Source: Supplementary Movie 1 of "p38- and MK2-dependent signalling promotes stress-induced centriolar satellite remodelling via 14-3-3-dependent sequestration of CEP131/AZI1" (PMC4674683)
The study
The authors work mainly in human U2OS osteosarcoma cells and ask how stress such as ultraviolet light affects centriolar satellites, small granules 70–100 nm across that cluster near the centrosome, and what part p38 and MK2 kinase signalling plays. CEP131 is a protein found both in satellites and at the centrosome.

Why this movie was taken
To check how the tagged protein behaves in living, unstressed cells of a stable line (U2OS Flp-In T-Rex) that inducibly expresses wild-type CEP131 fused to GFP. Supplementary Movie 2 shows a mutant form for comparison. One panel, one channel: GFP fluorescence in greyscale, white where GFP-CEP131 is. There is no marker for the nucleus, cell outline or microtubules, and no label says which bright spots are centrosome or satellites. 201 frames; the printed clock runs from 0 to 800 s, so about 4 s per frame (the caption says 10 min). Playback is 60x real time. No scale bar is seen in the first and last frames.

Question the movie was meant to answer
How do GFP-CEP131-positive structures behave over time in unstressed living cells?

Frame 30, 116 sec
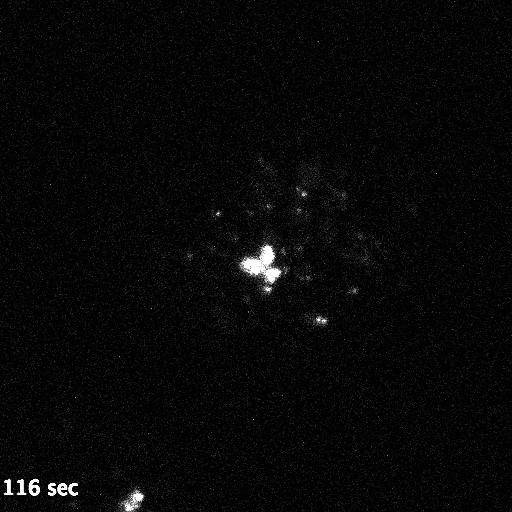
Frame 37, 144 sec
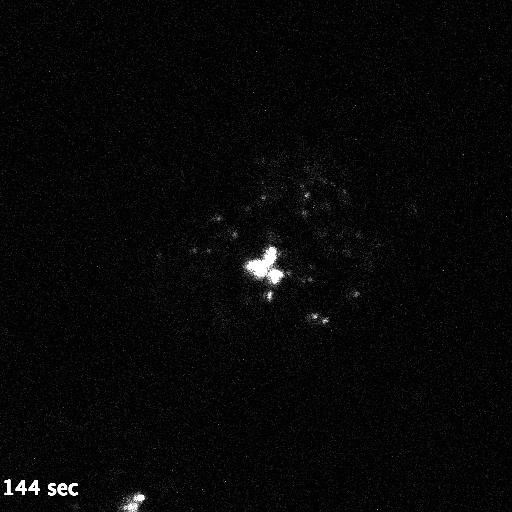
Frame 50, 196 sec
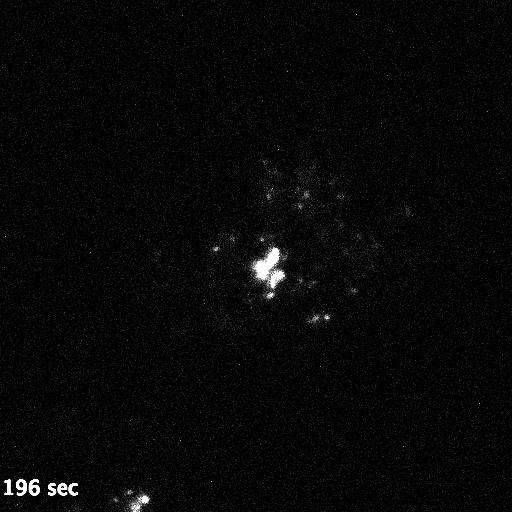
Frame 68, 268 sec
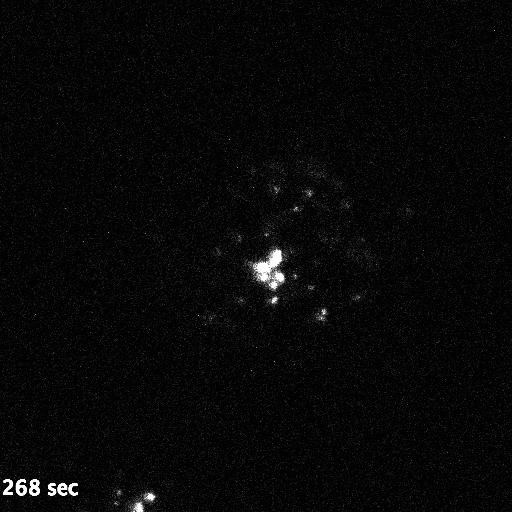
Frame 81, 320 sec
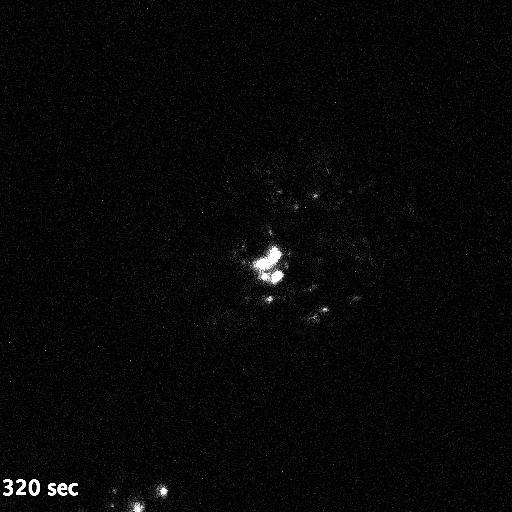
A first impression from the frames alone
A body shed by the core is held nearby for about 4 minutes, then dashes away within seconds. Seen: a bright compact body appears below the lower lobe at 92-96 s as the core loses similar signal. It touches the lobe, stretches, rounds up and stays at short range. At 336 s it leaves, and by 340 s it lies well to the left at nearly the same brightness. Inference: release seems to have two steps, detachment from the packed core and then escape from a short-range tether or a stalemate between opposing motors. A satellite population kept in this intermediate state would give stress signalling a place to act other than motors or scaffold assembly.

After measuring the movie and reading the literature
A centrosome-side granule waits, then runs away
In one living human cell, a bright protein granule appeared beside the cluster around the centrosome, stayed there about four minutes and then moved off within about 12 seconds, which fits the stop-and-go travel already published for these granules.

What could not be tested comes first: this is one channel in one plane, with no microtubule, motor or depth information, and the full sequence was followed for one body in one cell.

Within that limit the first reader's description holds. Nothing lies directly below the bright core at 92 s, and at 96 s a compact body is there. The box below the core gains 13,368 units as the core loses 13,333, the largest one-frame loss of 99; a wider box gives the same ranking. The core is saturated, so this supports separation without proving it. A granule sliding out from above or below the core would look the same.

For about 236 s the body stays 21-33 px from the core centre, close to the lobe at first and then drifting outwards. Between 332 and 344 s it leaves in moves of about 12, 22 and 17 px, keeping most of its signal for two frames and then blurring. A similar body later arrives from the left, waits about 76 s and vanishes; its identity is unknown.

The interpretation is only partly supported: 'separation, then escape' describes the sequence, but tether, stalemate and stress control are not shown. Relative to the core the body's wandering levels off, unlike the control pair. Added controls go against reading this as a tether. Two distant granules in the second movie level off as well, and a body waiting beside that core is steadier in the lab frame than relative to the core. That body never leaves in 199 frames. Another stays at the core edge for the 55 frames tracked, leaves for about 20 px and comes back within about 50 s. So departure need not be a committed escape, and in this one mutant cell waiting and leaving occur without the S47 and S78 sites.

The source paper already says that fusion, dissociation and step-wise transport are visible in these movies, naming transport towards the centrosome; the figures viewed hold no tracks. Imaging of the same protein reports fast runs with sometimes long stationary periods in both directions, and a tracking study reports pauses and splitting from the centrosome.

The best reading is ordinary stop-and-go satellite traffic. Whether pauses near the core last longer than pauses elsewhere remains open, because links broke too often here to compare them. It needs many volumetric tracks with microtubule and motor perturbation.

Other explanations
1. Focus entry: the body was always separate and came into focus at 96 s. For: single plane; it blurs at frame 87; a granule above or below the core sliding sideways would look the same. Against: no halo beforehand; largest core loss of 99 steps in two boxes. About 0.2.
2. The object at 340 s is another granule. Against: intermediate position at 336 s, similar signal, no other comparably bright body in the area searched. About 0.03.
3. A specific short-range tether. For: squared displacement relative to the core levels off (29 px2 at lag 16, 27.5 at lag 32) while the same-time control pair reaches 91. Against: the same levelling appears for granules far from the core in movie 2 in the lab frame (7.5 to 8.7 and 15.1 to 17.2 px2, lags 16 to 32); the body waiting in movie 2 is steadier in the lab frame than relative to the core (8.9 against 11.9 at lag 32), so it does not follow the core. In the first movie the gap creeps from 21 to 33 px, 4-frame movements of body and core barely correlate (0.15), and there are only about two independent long lags. About 0.05.
4. Motor stalemate: one way to produce an ordinary pause; cannot be tested without perturbing motors.
5. Stress-control point: no stressed movie exists here. Waiting and leaving also occur in the S47A/S78A cell (1 cell). About 0.03.

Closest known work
PMC3887133 (opened), nearest: Azi1-GFP in NIH-3T3 cells; saltatory motion with fast runs and sometimes long stationary periods, both ways relative to the centrosome. Same protein and behaviour. It does not, in the passages read, follow one body out of the core, through a wait and away.
PMC6776500 (opened): CCDC66 satellites; about 14% bimodal, runs interrupted by pauses; fusion and splitting with the centrosome. Other marker and cell line, 0.375 s frames.
PMC6070812 (opened): GFP-CEP131 U2OS cells tracked with and without sorbitol; velocities only in the passages read.
PMC5219025 (opened): review; CEP72 or CEP290 depletion aggregates satellites, attributed to defective dissociation from dynein.
PMC10901237 (not opened; abstract opening): PCM1 binds CROCC and intercentriolar fibres dock satellites; a candidate tether.
Left as new: only the worked timing of one body.

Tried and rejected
Repeated frames: none in either movie. Bright defocused precursor before frame 25: not found. Merger of the later body with the core at frame 138: core signal rises only to its earlier level, so not shown. Tether read from levelling-off: not specific in added controls. Early tracking window of the control pair (frames 1-55) drifts strongly and is not a clean control: 46 to 69 px2 relative to the core. Knob at upper right from frame 139: track slid onto the core, discarded. Dwell-time distribution over all granules: links broke too often, so pauses near and far from the core could not be compared statistically.

